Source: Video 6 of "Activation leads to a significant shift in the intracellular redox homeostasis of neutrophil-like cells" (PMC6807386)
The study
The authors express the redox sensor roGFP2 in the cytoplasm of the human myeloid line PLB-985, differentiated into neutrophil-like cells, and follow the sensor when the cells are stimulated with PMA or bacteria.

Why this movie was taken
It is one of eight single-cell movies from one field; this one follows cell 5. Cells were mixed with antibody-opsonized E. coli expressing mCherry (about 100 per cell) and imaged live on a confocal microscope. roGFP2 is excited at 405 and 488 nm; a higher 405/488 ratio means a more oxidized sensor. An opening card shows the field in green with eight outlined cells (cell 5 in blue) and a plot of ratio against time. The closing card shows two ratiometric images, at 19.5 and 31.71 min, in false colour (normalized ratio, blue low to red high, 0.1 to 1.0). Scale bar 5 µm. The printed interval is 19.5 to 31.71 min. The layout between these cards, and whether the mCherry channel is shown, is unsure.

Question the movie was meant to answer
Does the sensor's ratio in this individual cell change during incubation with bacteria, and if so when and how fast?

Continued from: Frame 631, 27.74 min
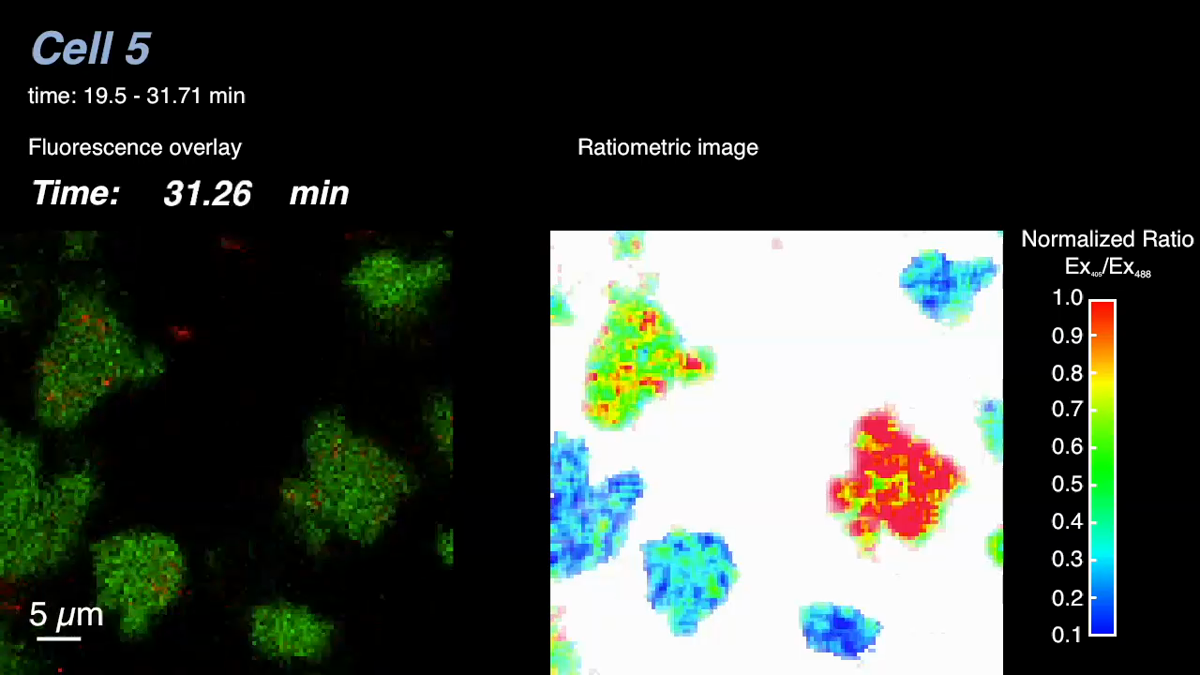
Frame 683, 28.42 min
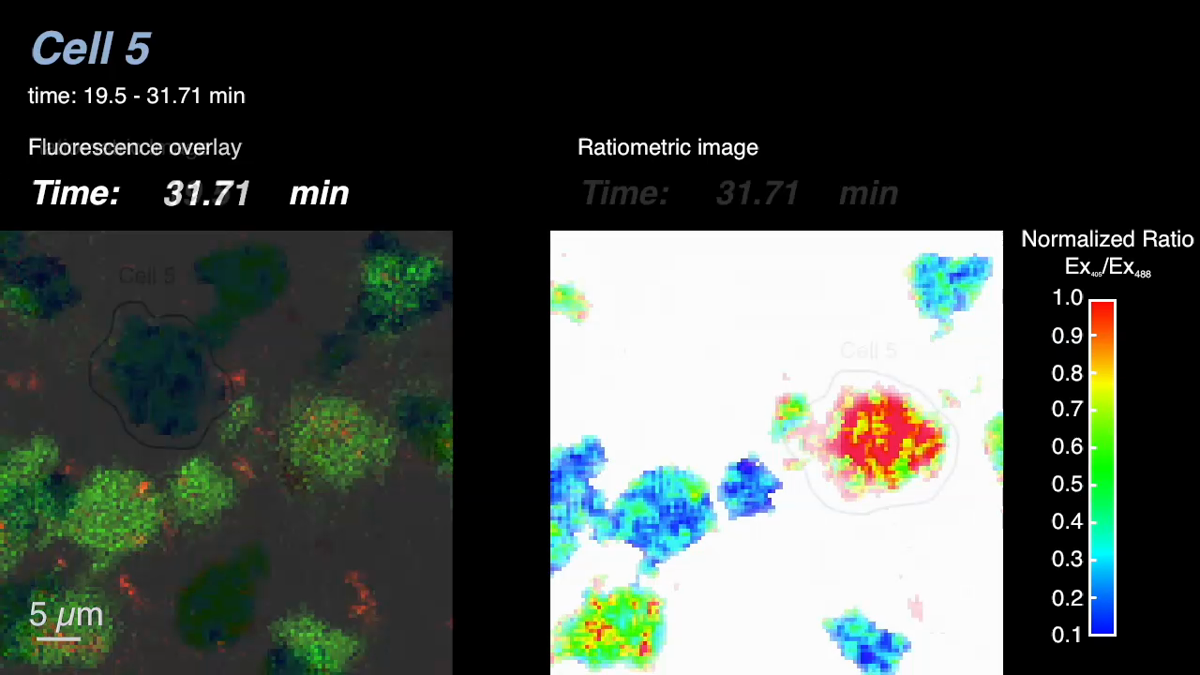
Cell 5 ends the recording with its cytosol still strongly oxidized. roGFP2 stays near 0.85–1.0 over most of the body to 31.71 min, against about 0.2–0.35 at the start, so glutathione-dependent reduction has not visibly recovered. The outline fading in over this cell confirms its identity; the dark cell shapes emerging in the overlay belong to the closing 19.5 min image.

Cell 5 draws in its lobes and rounds up between 31.26 and 31.71 min, its section falling from about 120 to 78 µm². mCherry spots overlap its centre and bacteria lie beside it, which fits uptake without proving it. The pale, near-maximal fringe on its flank has too little signal to show local oxidation.

A neighbour with bright mCherry at its edge stays near 0.2–0.3, so apparent contact again does not suffice at this time. The second oxidized cell fades out by 31.4 min and a small reduced cell comes and goes, so cells are moving through the focal plane. Two reduced cells hold their places meanwhile, so cell 5's shift of about 6 µm is not stage drift.

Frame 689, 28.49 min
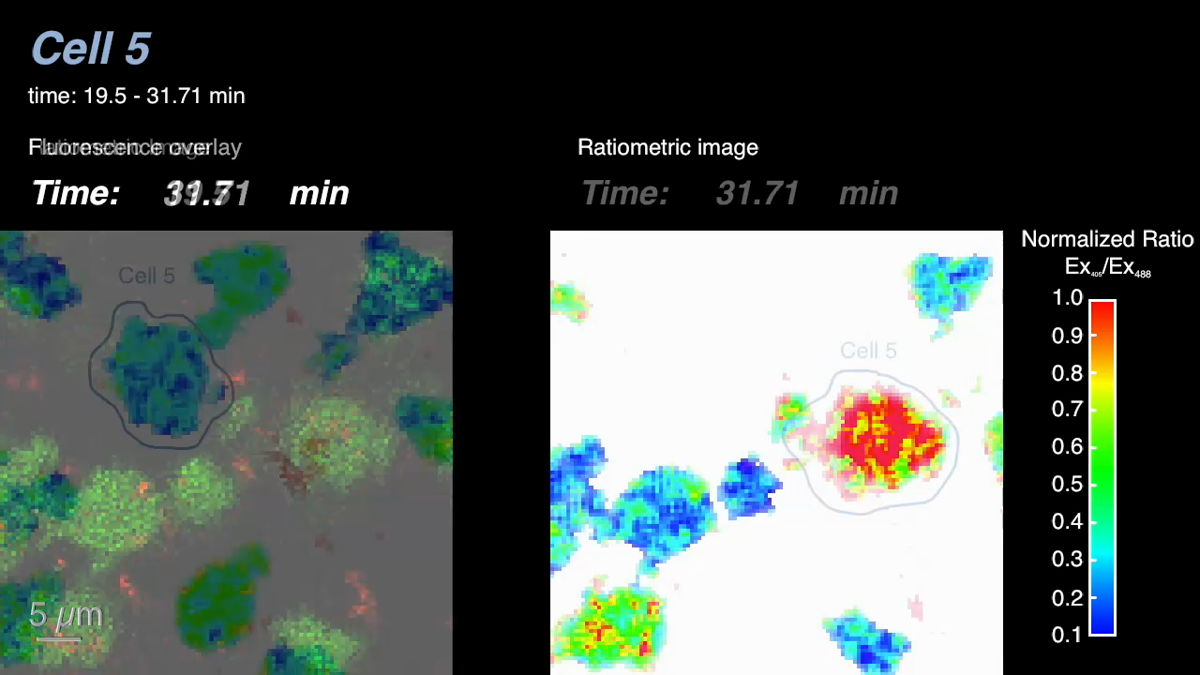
The cells do not change here: the clock for the oxidized state stays at 31.71 min while the 19.5 min ratio image reappears beside it. Cell 5's cytosol therefore went from largely reduced roGFP2, near 0.2–0.35, to nearly fully oxidized, without visible recovery by the last time point. The blended colours add no new ratio reading.

The pairing does show that cell 5 finishes about 20 µm from its starting outline, a net rate near 1.7 µm per minute. Its route was much longer, around 8 µm per minute along a path that turned back on itself. A cell near the upper right corner lies in almost the same place in both images. If it is the same cell, uniform drift cannot explain the shift, so crawling is the likelier account, though focal changes remain possible.

Cell 5 also ends beside and partly over the place where the faint near-maximal body lay at the start. That body moved away early in the recording, so the overlap is no evidence that cell 5 reached a bacterial clump there.

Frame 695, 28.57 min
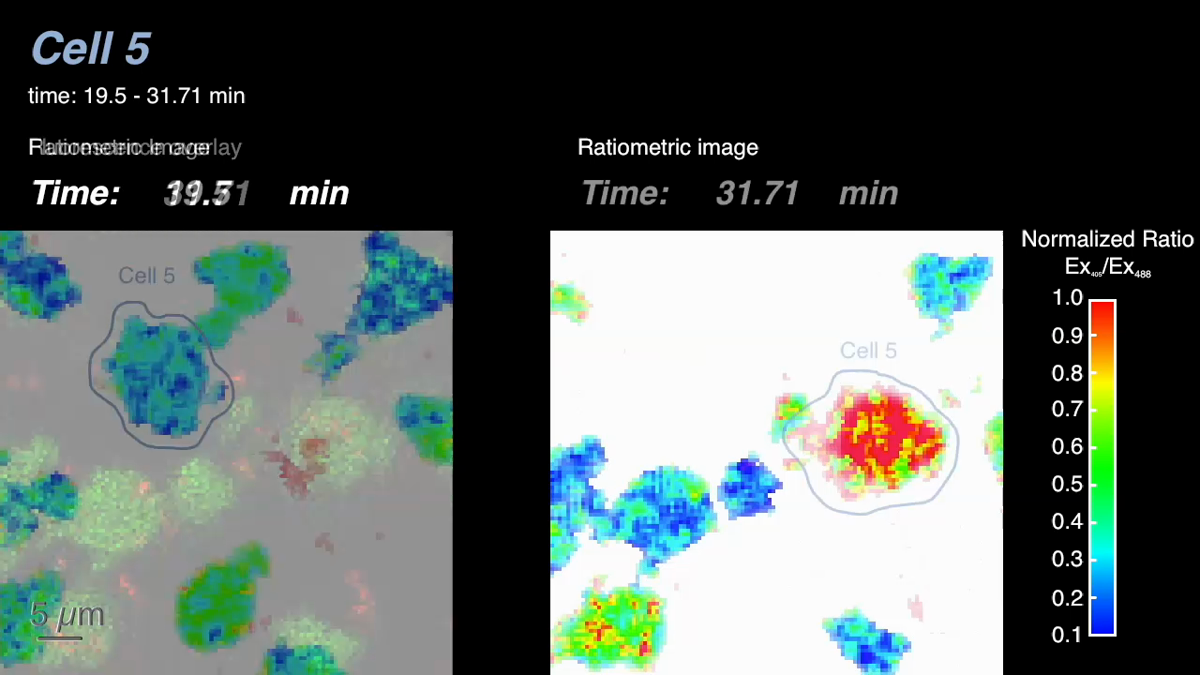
The cells show no new response, because the clock for the oxidized state is still 31.71 min and only the 19.5 min baseline is strengthening beside it. Cell 5 therefore remains a before-and-after pair: its cytosolic roGFP2 goes from about 0.2–0.35 to about 0.85–1.0, with no recovery recorded. The blended baseline colours cannot refine the first value.

The final ratio image does put cell 5 in context. The cell near the upper right corner, probably the same one in both images, ends at only about 0.2–0.4, and several others sit near 0.1–0.35. A cell toward the lower left is intermediate and patchy, at about 0.4–0.9. This spread fits individually timed triggering, with glutathione-dependent reduction probably still holding in the reduced cells. Because neighbours also moved or left the plane, most cannot be matched to their starting states, so the pair alone does not give their histories.

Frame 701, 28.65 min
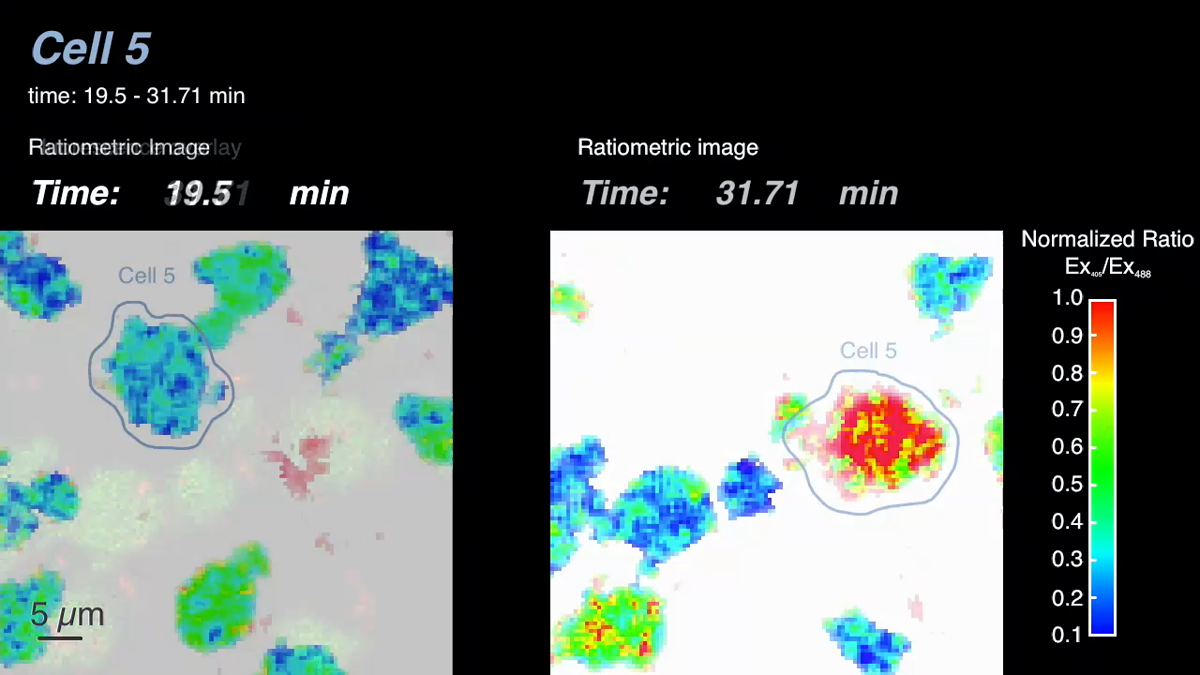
The cells do not change here: the clock for the oxidized state is still 31.71 min, and the 19.5 min baseline is only becoming clearer beside it. That baseline supports my earlier reading of cell 5 at about 0.2–0.35. At the end most of its body lies at 0.85–1.0, with a median near 0.96, and about a tenth of it reads below 0.8 as scattered lower-ratio pixels. The sensor pool may therefore not be entirely oxidized, although pixel noise could give the same mottling.

Neither state shows a clear ratio gradient across the cell body. Soluble roGFP2 probably diffuses through the cytosol within seconds, so even oxidant entering at one bacterial contact could yield a nearly uniform signal. The final pattern thus cannot locate the source.

The more oxidized starting cell, at about 0.4–0.6, has no counterpart at its original place at the end, so an early lead cannot be linked to its later outcome.

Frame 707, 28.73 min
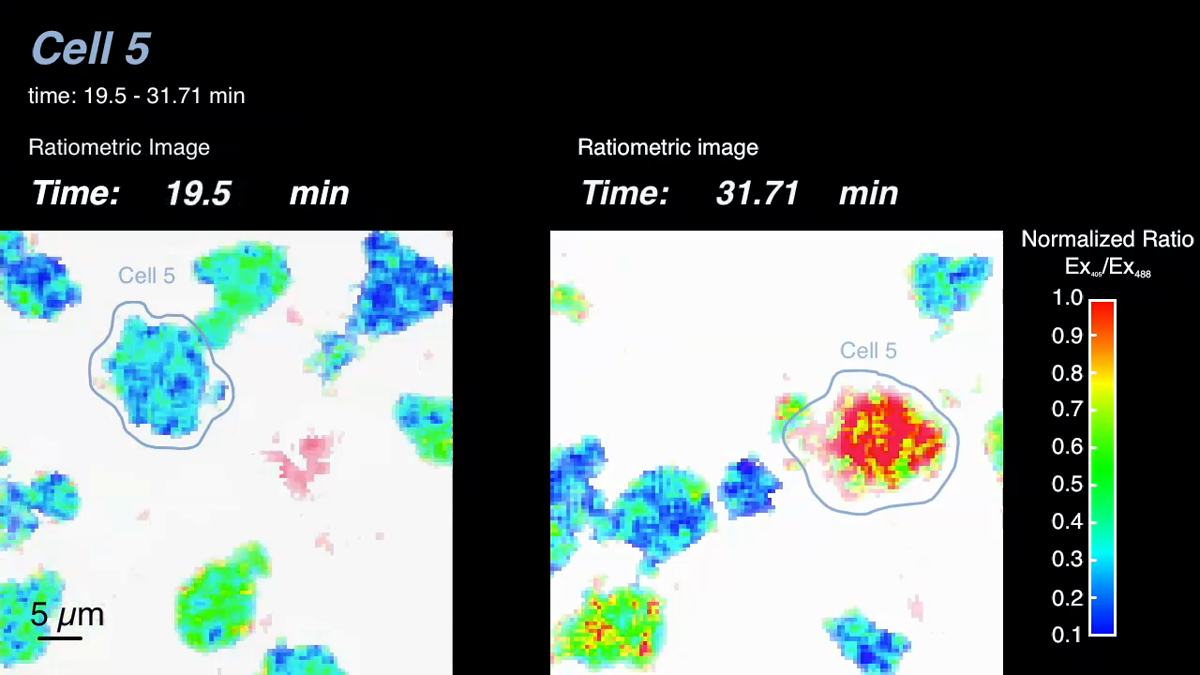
The cells show no new change, since the two images are still the 19.5 and 31.71 min states, but the baseline can now be read cleanly. Cell 5 begins with its cytosolic roGFP2 at about 0.2–0.35, below the neighbour touching it, at about 0.35–0.5, and the lower cell, at about 0.4–0.6. It ends as the most oxidized intact cell in view, so a high starting ratio was not required for strong oxidation. A later trigger, such as bacterial contact, followed by NOX2-derived oxidant outpacing glutathione-dependent reduction, remains the likeliest account, but NOX2 was not tested here.

The gain of about 0.6 over 12 min averages 0.05 per minute. The plotted slope is a little steeper, at 0.062, because the climb nearly stops late: the ratio gains only about 0.1 after 26.5 min. Since over half of the body then reads at the top of the scale, that slowing may partly reflect the display limit and the shrinking reduced pool rather than a true halt in oxidant supply. Bacterial uptake remains unproven.

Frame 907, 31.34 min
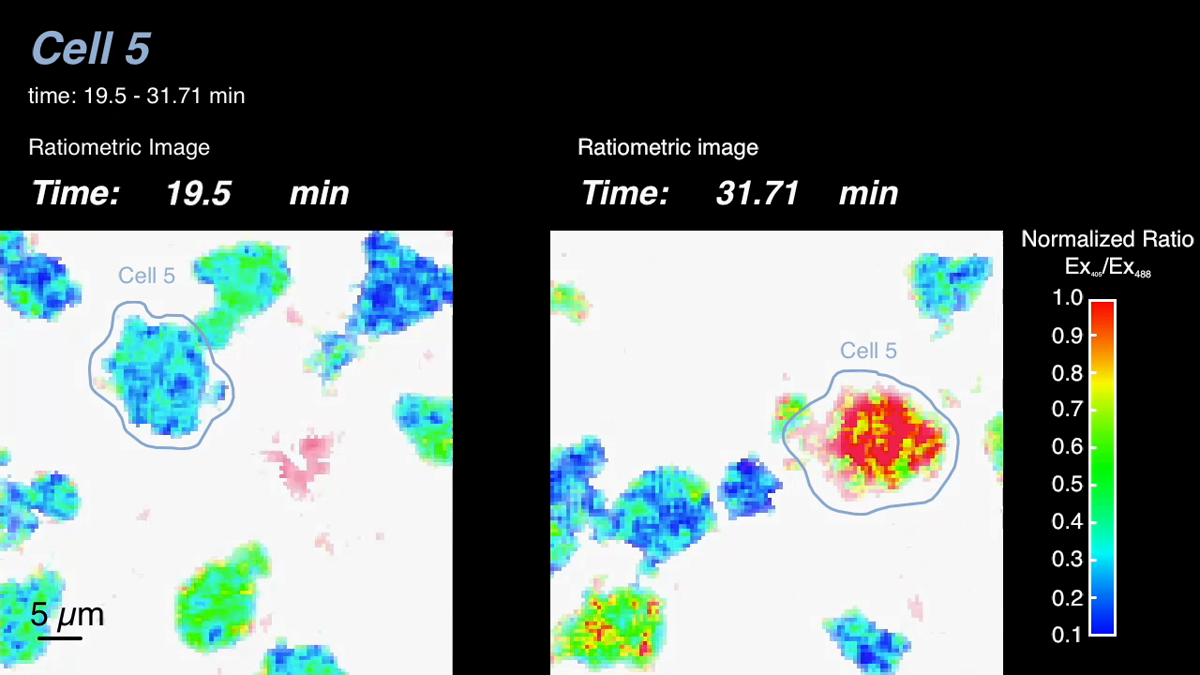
The cells do not change here: both images remain fixed at 19.5 and 31.71 min, so the extra playback time says nothing about whether cell 5 stays oxidized or recovers after 31.71 min.

The held pair answers the question for this cell. Its cytosolic roGFP2 moves from about 0.2–0.35 to about 0.75–1.0 over most of the body. The recording between them showed a climb over several minutes, interrupted by a stall near 25 min, rather than a single abrupt switch, consistent with oxidant supply progressively outpacing glutathione-dependent reduction.

The final body still shows no clear gradient. A few patches at cell 5's lower margin read about 0.5–0.8, but its lower edge as a whole has a median near 0.94 against 0.99 at its upper edge. Thin, dim edges could produce that small difference, so it is weak evidence for a truly less oxidized rim. Nearby cells still at about 0.1–0.35 support cell-by-cell triggering. Bacterial uptake and NOX2 as the source remain inferences.

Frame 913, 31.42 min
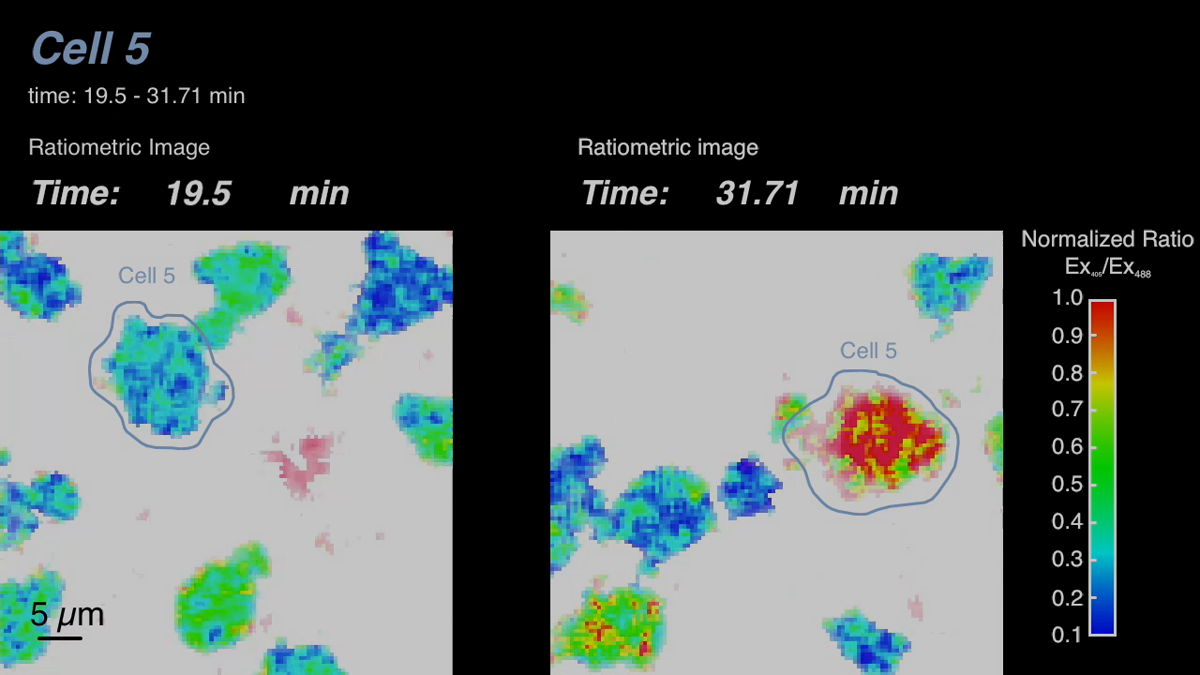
The cells do not change here: both images are still the 19.5 and 31.71 min states, and the whole card dims evenly as the movie closes, so the darker tones are not a fall in ratio. Cell 5's last recorded state is therefore a strongly oxidized cytosol, with roGFP2 at about 0.75–1.0 over most of the body against about 0.2–0.35 at the start. Whether glutathione-dependent reduction later restores it was not recorded.

The baseline does help with cell 5's lower final margin. The reduced cell near the upper right corner reads about 0.1–0.25 in its body, but its thin, dim tail scatters to about 0.2–0.6. Thin cytoplasm thus probably gives noisy, mid-scale ratios whether a cell is reduced or oxidized, which further weakens the case for a truly less oxidized rim in cell 5. Bacterial uptake and NOX2 as the oxidant source remain inferences.

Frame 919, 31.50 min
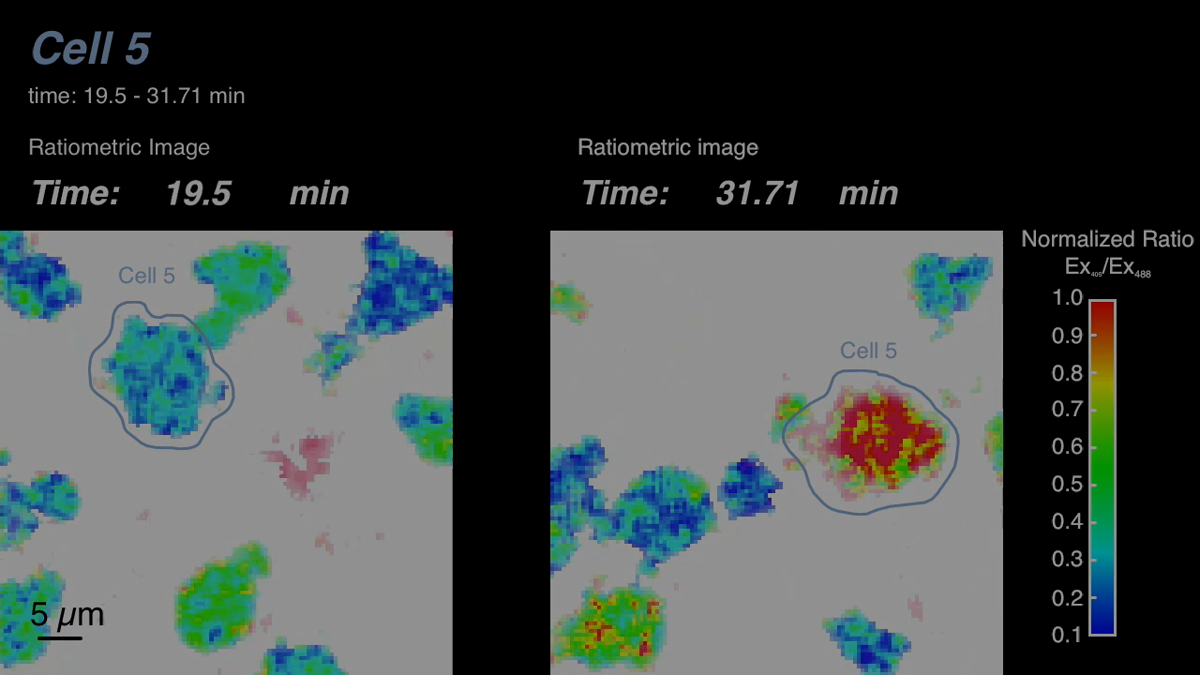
The cells do not change here: both images stay at 19.5 and 31.71 min while the whole card keeps dimming, so nothing new is learned about whether cell 5 recovers. Its roGFP2 record still ends at about 0.75–1.0 over most of the body, against about 0.2–0.35 at the start, with several neighbours at about 0.1–0.35.

One correction: I called cell 5 nearly fully oxidized, but that assumes a normalized ratio of 1.0 marks complete sensor oxidation, and no calibration is shown. The 405/488 ratio also does not rise linearly with the oxidized fraction of roGFP2. The safe conclusion is a large, gradual shift of the cytosol toward oxidation, probably because oxidant supply outpaced glutathione-dependent reduction, with NOX2 as the source and bacterial uptake as the trigger still inferred.

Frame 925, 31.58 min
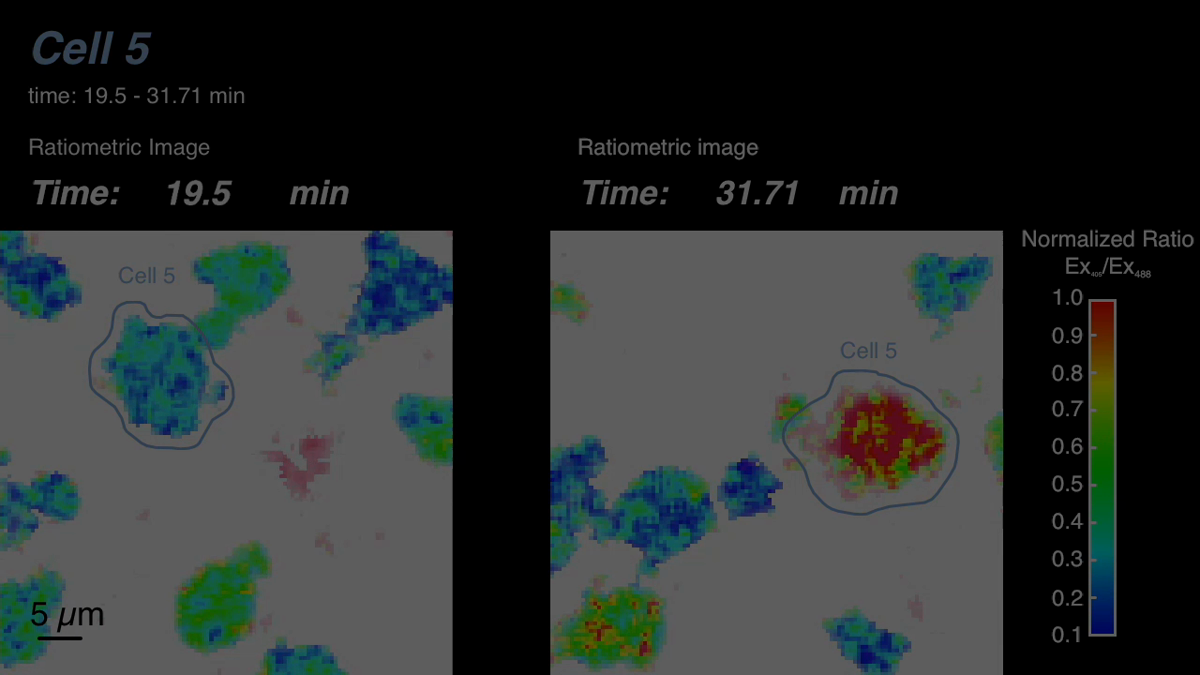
The cells do not change here: both images stay at 19.5 and 31.71 min while the card fades evenly, so the record still ends with cell 5 strongly oxidized and its recovery unknown.

The held images do show how local the oxidation is. At the end, a small cell only about 5 µm from cell 5's body keeps its roGFP2 at about 0.1–0.25, while cell 5 reads about 0.75–1.0. H2O2 can cross membranes, but dilution in the medium and the neighbour's own peroxidases and glutathione system probably keep any leakage from oxidizing its sensor. This small cell appeared only late in the recording, so its exposure may have been brief and the test is weak. It nonetheless fits oxidation driven from within or at the surface of cell 5, with NOX2 as the source and bacterial uptake as the trigger still inferred.

